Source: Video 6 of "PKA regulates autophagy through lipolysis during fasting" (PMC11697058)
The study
The authors fast Caenorhabditis elegans for short (4 h) or long (8 h) periods and follow stored lipids, free fatty acids, autophagy and kinase activity. They also treat worms with berberine, an AMPK activator, to induce autophagy, and measure feeding-related behaviour, movement and lifespan.

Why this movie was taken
It belongs to the pharyngeal pumping measurements, in which cycles of contraction and relaxation of the pharyngeal muscles were counted by eye from bright-field images. It is a single panel labelled "Fed", showing the front part of one worm. There is no fluorescent marker; colours are those of the bright-field image. Printed labels with arrows or a bracket mark the mouth tip, pharynx, grinder and intestinal tract; they are overlays and stay fixed in the frame. Worms were generally used as young adults; the strain in this movie is not stated (probably wild-type N2). No clock or scale bar is visible in the frames provided, and the frame interval and playback speed are not stated. About half of the frames are duplicates.

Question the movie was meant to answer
Do the pharynx and grinder of a fed worm move, and if so, how often and how regularly?

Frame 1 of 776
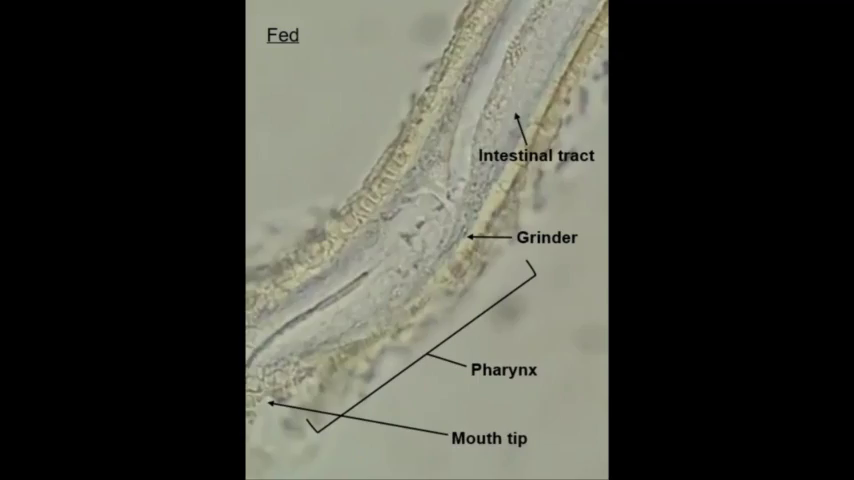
The pharynx of *C. elegans* is a neuromuscular pump that draws in bacteria, concentrates and crushes them, and passes them to the intestine. From other work, its radially arranged muscle filaments pull the cuticle-lined lumen open when they contract, drawing in bacteria and liquid; relaxation closes the lumen, expelling liquid while bacteria are retained. In the terminal bulb the same contraction moves the grinder's hardened cuticle plates against each other. Isthmus peristalsis feeds the bulb, and a valve leads from it to the gut. The muscle is intrinsically excitable, but cholinergic MC neurons set the fast pace, glutamatergic M3 neurons shorten each contraction, and food-linked serotonin raises the rate, typically to about four pumps per second on bacteria. Counting grinder cycles therefore probes how feeding state reaches this muscle, here giving the fed reference for fasted worms.

In this worm, the dark line along the pharyngeal axis is probably the cuticle-lined lumen. Its narrowness fits relaxed muscle, although focal plane could also make it look thin. Small dark plates within the rounded terminal bulb are probably the grinder, and the pale channel behind it is probably the intestinal lumen bordered by granular gut cells. One frame cannot show whether the pharynx is pumping.

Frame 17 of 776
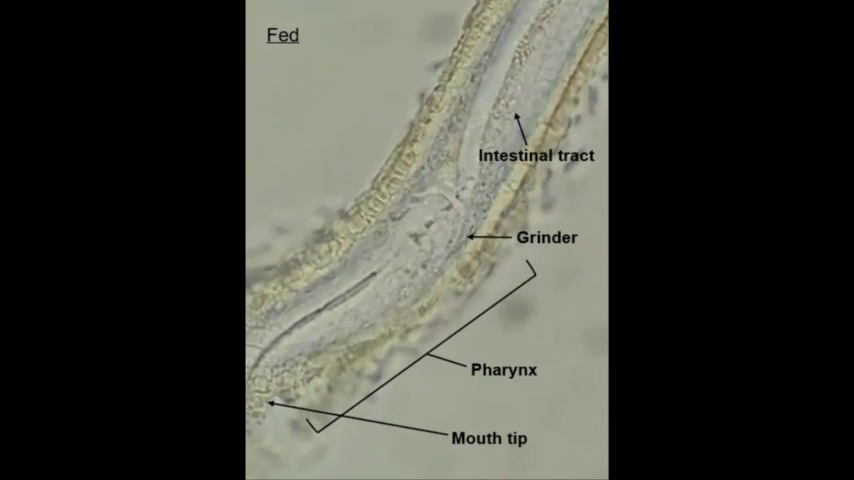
The pharynx appears to stay at rest through this interval. The probable grinder plates keep the same spacing and angle within the terminal bulb, and the presumed lumen ahead of them remains a thin, dark line. A pump would widen the lumen and swing the plates, then reverse both as the muscle relaxed. The intestinal lumen also keeps its width, and no material visibly passes the valve.

The worm is not crawling either: its bend is unchanged, and the clumps outside its body shift with it, so the displacement is of the whole field.

The muscle is therefore probably between action potentials, with its filaments relaxed. A brief contraction could still fall between the frames examined, and without a time scale this pause cannot be converted into a rate. If the rest proves long, weak MC or serotonin drive, perhaps because the mounted worm has little food around it, would be one explanation.

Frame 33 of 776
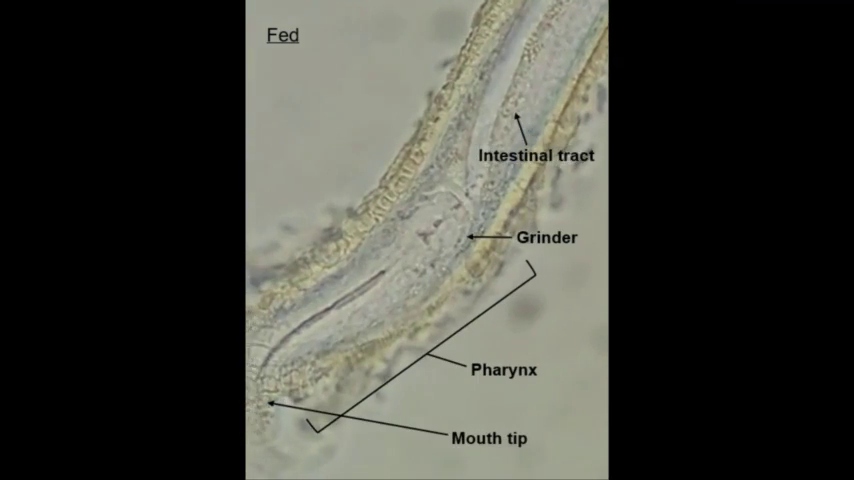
The pharyngeal muscle still shows no clear pump, so the rest described earlier appears to continue. The probable grinder plates keep their place within the terminal bulb. Their outlines look slightly more joined, but they do not swing and return as they would in a contraction, so a small focus change explains this as well. The presumed lumen ahead stays thin, the gut lumen keeps its width, and nothing visibly crosses the valve. The worm and the debris outside it shift together, so this is drift, not locomotion.

In other recordings, one contraction lasts only about 0.08 to 0.12 s (PMC5296638, PMC4585839), and well-fed worms on bacteria leave only short gaps between pumps. If playback is near real time at about 30 frames per second, a rest this long would be unusual and would suit low excitatory drive, perhaps from mounting or scarce food. With the time scale unknown, slowed playback or a contraction missed between the examined frames remains possible.

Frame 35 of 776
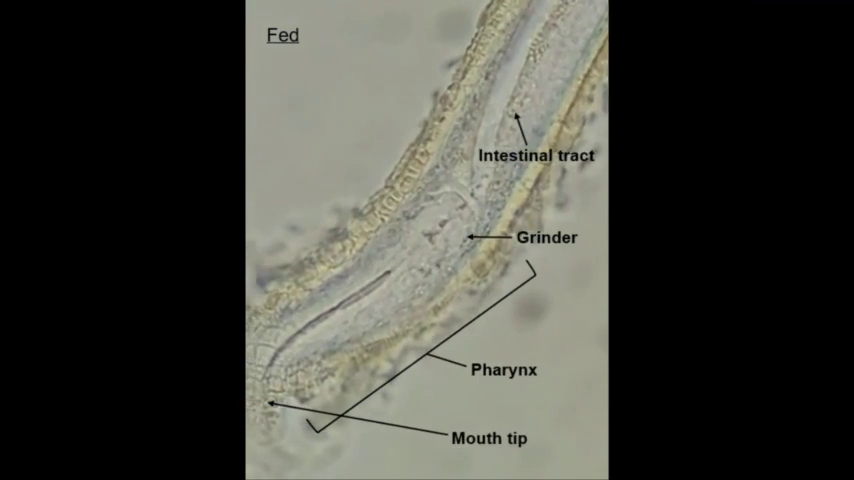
The pharynx still shows no contraction. The probable grinder plates keep their spacing and angle within the terminal bulb, and the presumed lumen ahead remains thin along its visible length. The gut lumen keeps its width too, with no visible passage of material through the valve. The pharynx, gut, body wall and outside debris all shift together by about the same amount, so this small sideways step is movement of the whole field, not pumping or crawling.

These frames are so close together that, at ordinary video rates and real-time playback, they would span less than one typical pump. The lack of movement here therefore adds little evidence for a long pause or weak MC or serotonin drive. It fits muscle at rest between action potentials, and says nothing yet about the fed worm's rate or rhythm.

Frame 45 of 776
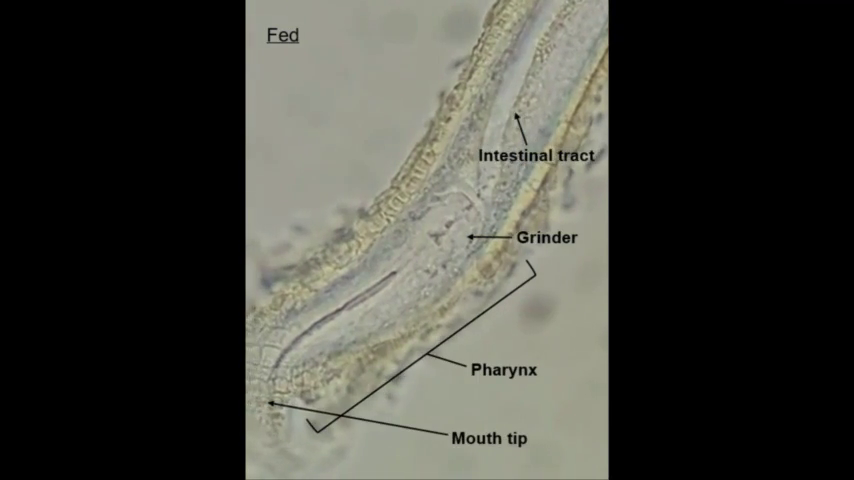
The pharynx stays in its relaxed state, with no contraction detectable in the terminal bulb or ahead of it. The probable grinder plates keep their spacing and tilt, the presumed lumen remains a thin line, and no material visibly enters the gut. Pharynx, intestine, body wall and outside debris all move sideways together, so neither the pharyngeal muscle nor the body-wall muscle is producing this displacement.

This stretch is followed closely enough that a contraction of typical length would be hard to miss, if playback is near real time at about 30 frames per second. At about four pumps per second, roughly one cycle would be expected here, so its absence adds modest support for a real gap between pumps. Weak MC or serotonin drive remains one guess. Slowed playback would make the same stillness only a fraction of a normal relaxed phase, so it does not yet indicate low feeding activity.

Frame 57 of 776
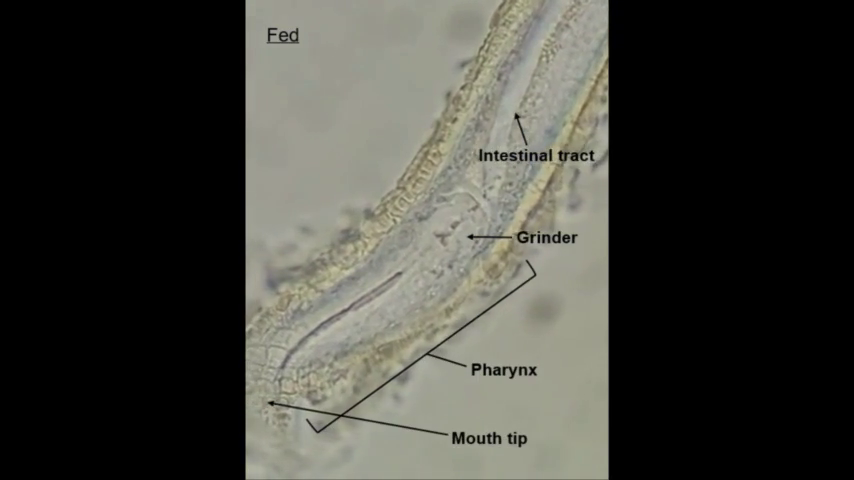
The pharyngeal muscle stays relaxed through another closely followed stretch. The probable grinder plates neither swing nor separate, the presumed lumen ahead stays thin, and both move with the gut, body wall and outside debris as the whole field drifts. If playback is near real time at about 30 frames per second, this and the preceding stretch would together cover nearly three cycles at four pumps per second, so the case for a real gap is stronger. Slowed playback could still explain it.

The body-wall muscle is also quiet, with no bending of the visible body. Stillness in both muscle systems could reflect restraint or an immobilising drug during mounting, or satiety quiescence, in which well-fed worms in other studies stop both feeding and moving. These are guesses. The gut lumen keeps its width, as expected without pumping: its anterior cells have no muscle sheath of their own to propel contents.

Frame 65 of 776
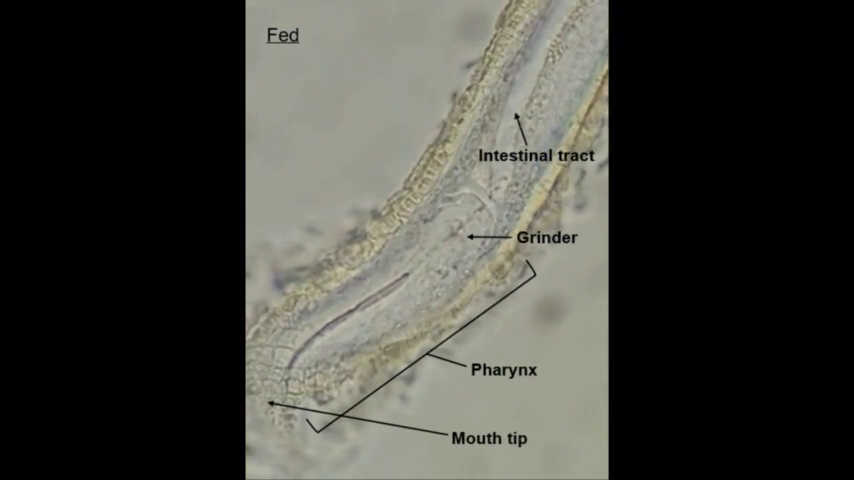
The terminal-bulb muscle has probably started a contraction, the first sign of a pump so far. The probable grinder plates keep their resting place at first, then shift toward the intestine by more than the presumed lumen and the bulb's rear border, which move only with the field. The plates also lose their distinct T shape and look fainter and more drawn out, as rotating cuticle teeth would. A focus change alone would not explain this displacement within the bulb.

The step takes only a few frames, which suits the onset of a muscle action potential, when calcium entry shortens the radial filaments and pulls the plates backward. The return has not been seen, so this is half a cycle at most. The presumed lumen ahead shows no clear widening, although front and bulb normally contract nearly together; focal plane or a small opening could hide it.

If confirmed, the grinder muscle is excitable, which weakens pharyngeal paralysis or complete feeding quiescence as explanations for the earlier rest.

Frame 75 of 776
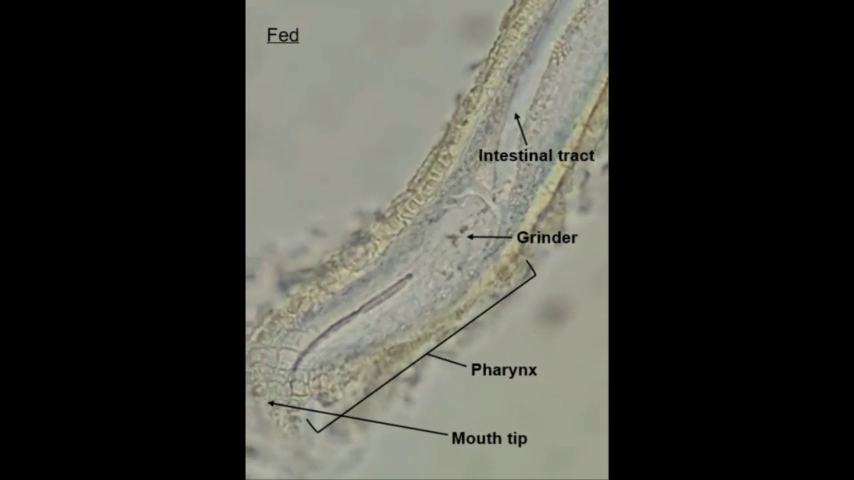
The terminal-bulb muscle has relaxed, completing the first full grinder cycle seen in this worm and supporting the earlier reading of a contraction. The grinder plates stay displaced toward the gut and blurred together through most of the interval, then in the last few frames snap forward to their sharp T-shaped resting arrangement, while the bulb's rear border moves only with the field.

A sustained hold followed by abrupt return fits the plateau-shaped action potential known from this muscle: calcium entry maintains contraction until rapid repolarisation, carried largely by the potassium channel EXP-2, ends it. M3 input can hasten that repolarisation.

The plates were held back for at least about eight frames. At 30 frames per second in real time, that exceeds a typical pump, so either playback is slowed or this contraction is prolonged, perhaps by weak M3 input. The presumed lumen ahead still shows no clear opening, and nothing visibly crosses the valve, so swallowing is not shown. One cycle gives no rhythm.

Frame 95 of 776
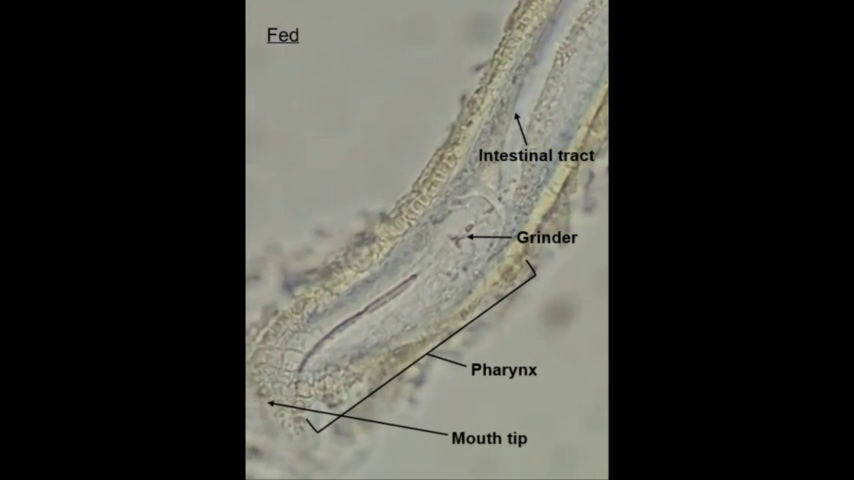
The terminal-bulb muscle stays relaxed after its pump, with no second contraction. The grinder plates keep their T-shaped resting arrangement, and they drift with the bulb's rear border, the lumen line and the gut. The gut lumen does not change and no food visibly passes the valve.

This rest has already outlasted the roughly eight or more frames of contraction, and the pause before the pump was longer still. Uniformly slowed playback stretches both phases equally, so it cannot explain the long rest relative to contraction, as earlier notes allowed; uneven frame duplication could distort it somewhat. In other recordings of rapid feeding, contraction fills much of each cycle.

The pharynx is therefore probably pumping below its fast fed pace here. The repolarised muscle may be waiting for its next trigger: without strong MC input through the EAT-2 nicotinic receptor, it can still fire, but slowly. Low serotonin or mounting effects could contribute. One cycle still gives no measure of regularity.

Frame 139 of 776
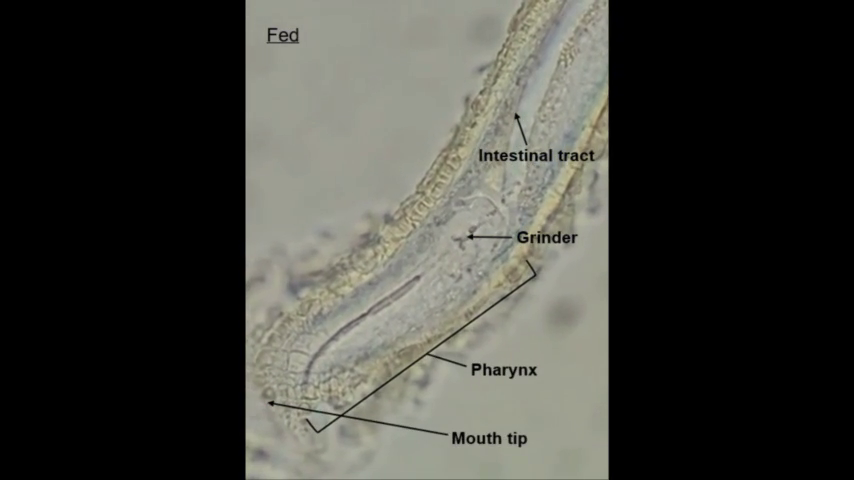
The terminal-bulb muscle probably remains relaxed, and the pause after its single pump has lengthened. The grinder plates keep their T-shaped resting arrangement at every point examined, shifting only with the bulb's rear border, the gut and the debris outside the worm. The presumed lumen can be traced slightly farther toward the mouth but does not widen, so a small focus or tilt change explains this better than muscle opening it. A contraction as long as the earlier one would probably have been caught; a much briefer one could have been missed.

The rest now lasts several times longer than the contraction, strengthening the case for slow pumping. Refractoriness is an unlikely cause, since pharyngeal muscle in other work recovers quickly enough to fire several times per second. More probably the muscle is excitable but rarely brought to threshold, as expected with little MC drive. Worms away from bacteria also pump slowly, so "Fed" may describe this worm's history rather than its surroundings while mounted.

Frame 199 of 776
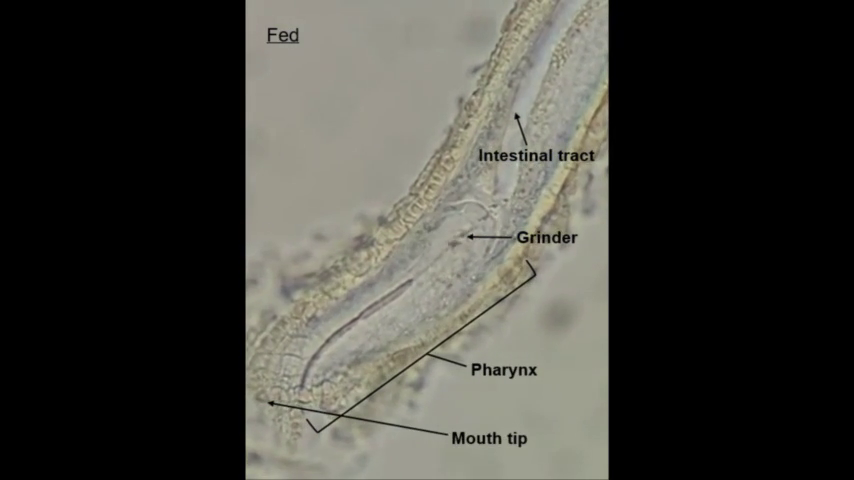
The terminal-bulb muscle has probably begun a second contraction at the end of this interval, after mostly appearing relaxed. The grinder plates keep a recognisable resting arrangement through most of it, then lose their T shape and become fainter and drawn out along the pharyngeal axis, as they did during the first pump. Unlike then, they show little backward shift beyond the field's drift, and the presumed lumen ahead is sharper near the mouth, so a focus change remains a rival explanation. Their return to rest would settle it.

If this is a pump, the pharynx can fire repeatedly and is not blocked. About 130 frames would then separate the two onsets, or roughly four seconds at 30 frames per second in real time, far slower than typical feeding on bacteria. Short pumps may have been missed, however. Such spacing would fit intrinsic muscle excitability with little MC drive. The anterior gut channel looks clearer, but nothing visibly crosses the valve, so swallowing remains unshown.

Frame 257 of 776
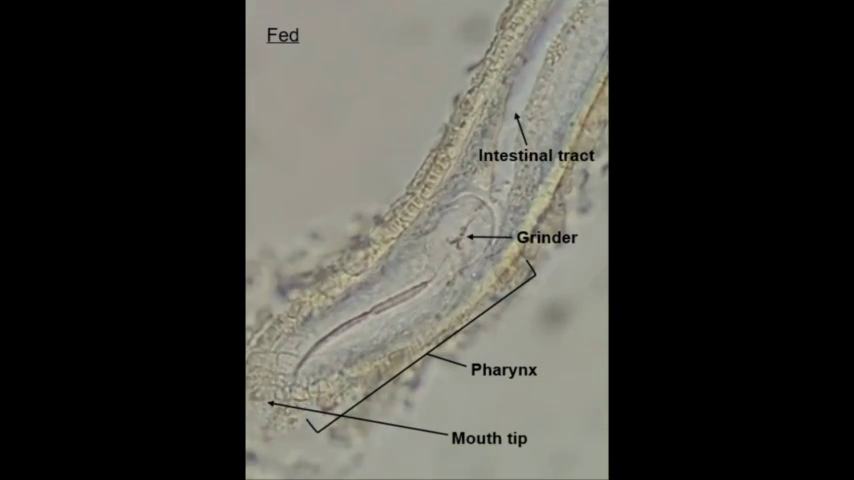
The terminal-bulb muscle completes its second contraction and relaxes, which supports the earlier tentative reading. The grinder plates stay faint and drawn out until about frame 205, regain their forked resting shape by frame 207, and hold it for the rest of the interval with no further pump. The contraction lasts about six to eight frames, slightly less than the first. Such a brief change and full return inside the bulb is hard to explain by focus alone.

More slowly, the pharynx bends at the isthmus. The lumen ahead of the bulb slides toward the gut by about a third of its distance from the grinder, while the grinder moves only about a quarter as far and the outside debris barely shifts. The lumen axis and the line from its rear end to the grinder, about 11° apart at first, come to differ by about 32°. Weak head or body-wall muscle contraction could push the flexible isthmus out of line; passive settling of the mounted head is another possibility.

Two cycles give one interval and no measure of regularity, and no food visibly enters the gut.

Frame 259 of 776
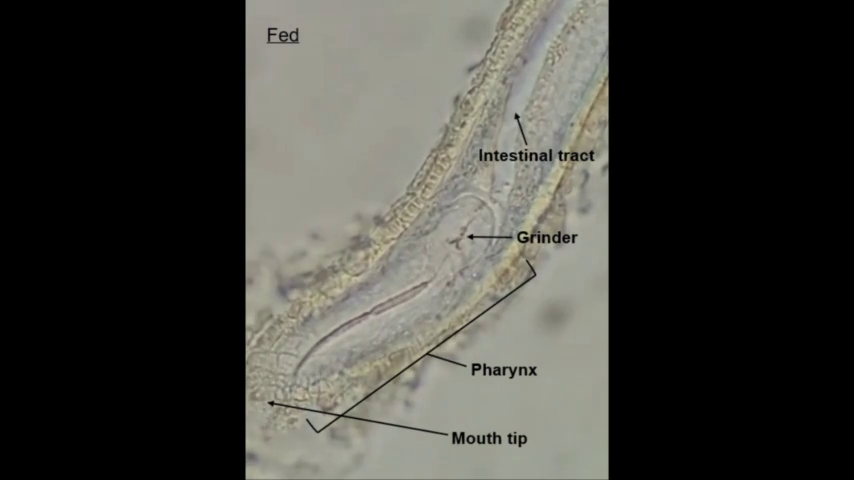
The pharyngeal muscle shows no contraction over this very short step. The grinder plates keep their angular resting arrangement within the terminal bulb, the presumed lumen ahead keeps its width and its small step, and the gut channel is unchanged. With about half the frames duplicated, these two may span only one new exposure, so the stillness adds almost nothing about the length of the pause or the pumping rate.

The rear part of the presumed lumen does appear as two dark edges with a paler space between them, probably opposite faces of its cuticle lining seen in focus. Because that gap stays the same while the grinder rests, nothing here shows muscle actively opening it. A slight standing gap or a tilted view of the three-sided lumen is more likely than a pump in progress.

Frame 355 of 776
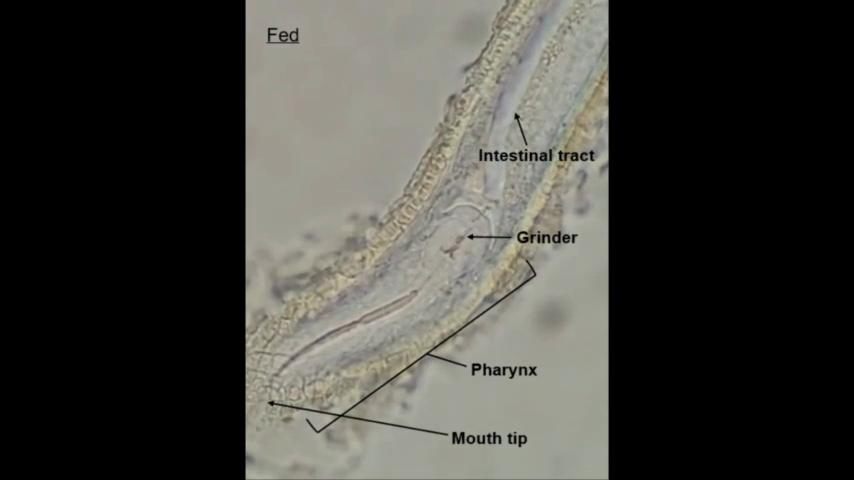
The terminal-bulb muscle contracts a third time midway through this interval. From about frame 313 to 317 the grinder's fork opens into a rounded cluster of separated plates nearer the gut, and it is forked again by frame 319. This is the clearest opening so far, as expected if the radial filaments pull the plates apart and rotate them. During the same few frames the rear lumen tilts by about 5° and its rear end dips, then swings most of the way back on relaxation. Its narrow gap does not widen. The bulb may tug the isthmus as it shortens, or the front muscle may contract with too small an opening to see.

The onset follows the previous one by about 114 frames, a little under four seconds if playback is real time at 30 frames per second, again far slower than feeding on bacteria.

Over the next 25 or so frames the pharynx slides toward the mouth, reversing the earlier slide toward the gut. The lumen moves by about a quarter of its distance from the grinder and the grinder by roughly half that, while debris outside barely shifts. This outlasts the pump many times, so weak head muscle is a more likely cause than pharyngeal contraction. The slide makes the isthmus less bent, and no food visibly enters the gut.

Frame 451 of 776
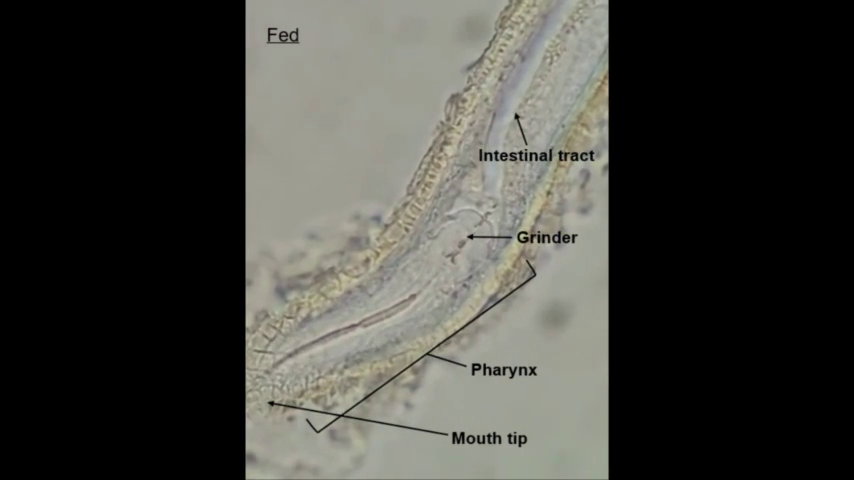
The terminal-bulb muscle contracts once in the middle of this interval. From about frame 405 to 411 the grinder plates draw toward the gut and lose their fork, and by frame 413 the fork has returned. As in the last pump, the rear lumen tilts by about 3° during the contraction and swings back on relaxation, without widening. The onset follows the previous one by about 92 frames, so four contractions now give intervals of roughly 134, 114 and 92 frames. The muscle is firing repeatedly but slowly, as earlier notes suggested.

Around this pump the pharynx slides along the body axis. It moves toward the gut within about the first 20 frames, holds there until the contraction, then slides back toward the mouth over about the next 30 frames. The grinder moves about half as far as the lumen ahead, while outside debris barely shifts, so the isthmus flexes between them. The return again starts as the grinder relaxes. Head-muscle activity timed with the pump, or recoil after it, could produce this.

During the return, dark spots become clearer from the grinder through the bulb's rear border to the valve while the fork stays at rest. They come into view gradually with the slide, so cuticle lining entering focus is more likely than food, whose passage is not seen.

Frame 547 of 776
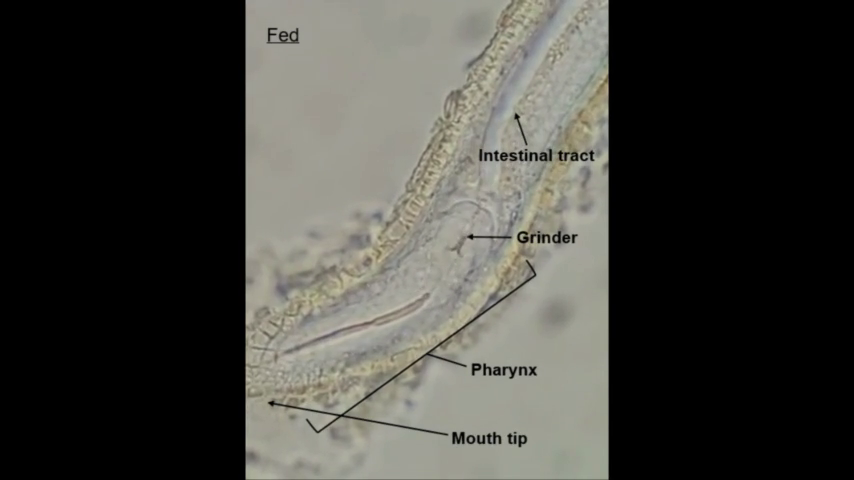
The terminal-bulb muscle contracts twice in this interval. After resting since the last pump, the grinder loses its fork at about frame 497, opens into a rounded outline around a pale centre nearer the gut, and is forked again by frame 505. It opens again at about frame 539, stays open through 545, and is back to a drawn-out fork at the end. The two onsets are only about 42 frames apart, roughly 1.4 seconds at 30 frames per second in real time, against 92 before the first of them. The pharynx is thus speeding up, though still far below fed feeding rates, so its spacing is uneven.

Each contraction lasts about eight frames. The narrow rear gap of the lumen does not widen with either, and only the second brings a small tilt of the rear lumen. A thin line joins the lumen to the grinder at times, perhaps isthmus lumen opening to pass food back, or simply a focal change.

The front pharynx slides toward the gut until about frame 527, bending the isthmus further, then starts back toward the mouth as the second pump occurs, while outside debris stays put. This resembles the slide after the previous pump, so head muscle and pharynx may be active together. The dark spots behind the grinder fade during the backward slide; swallowing remains unproven.

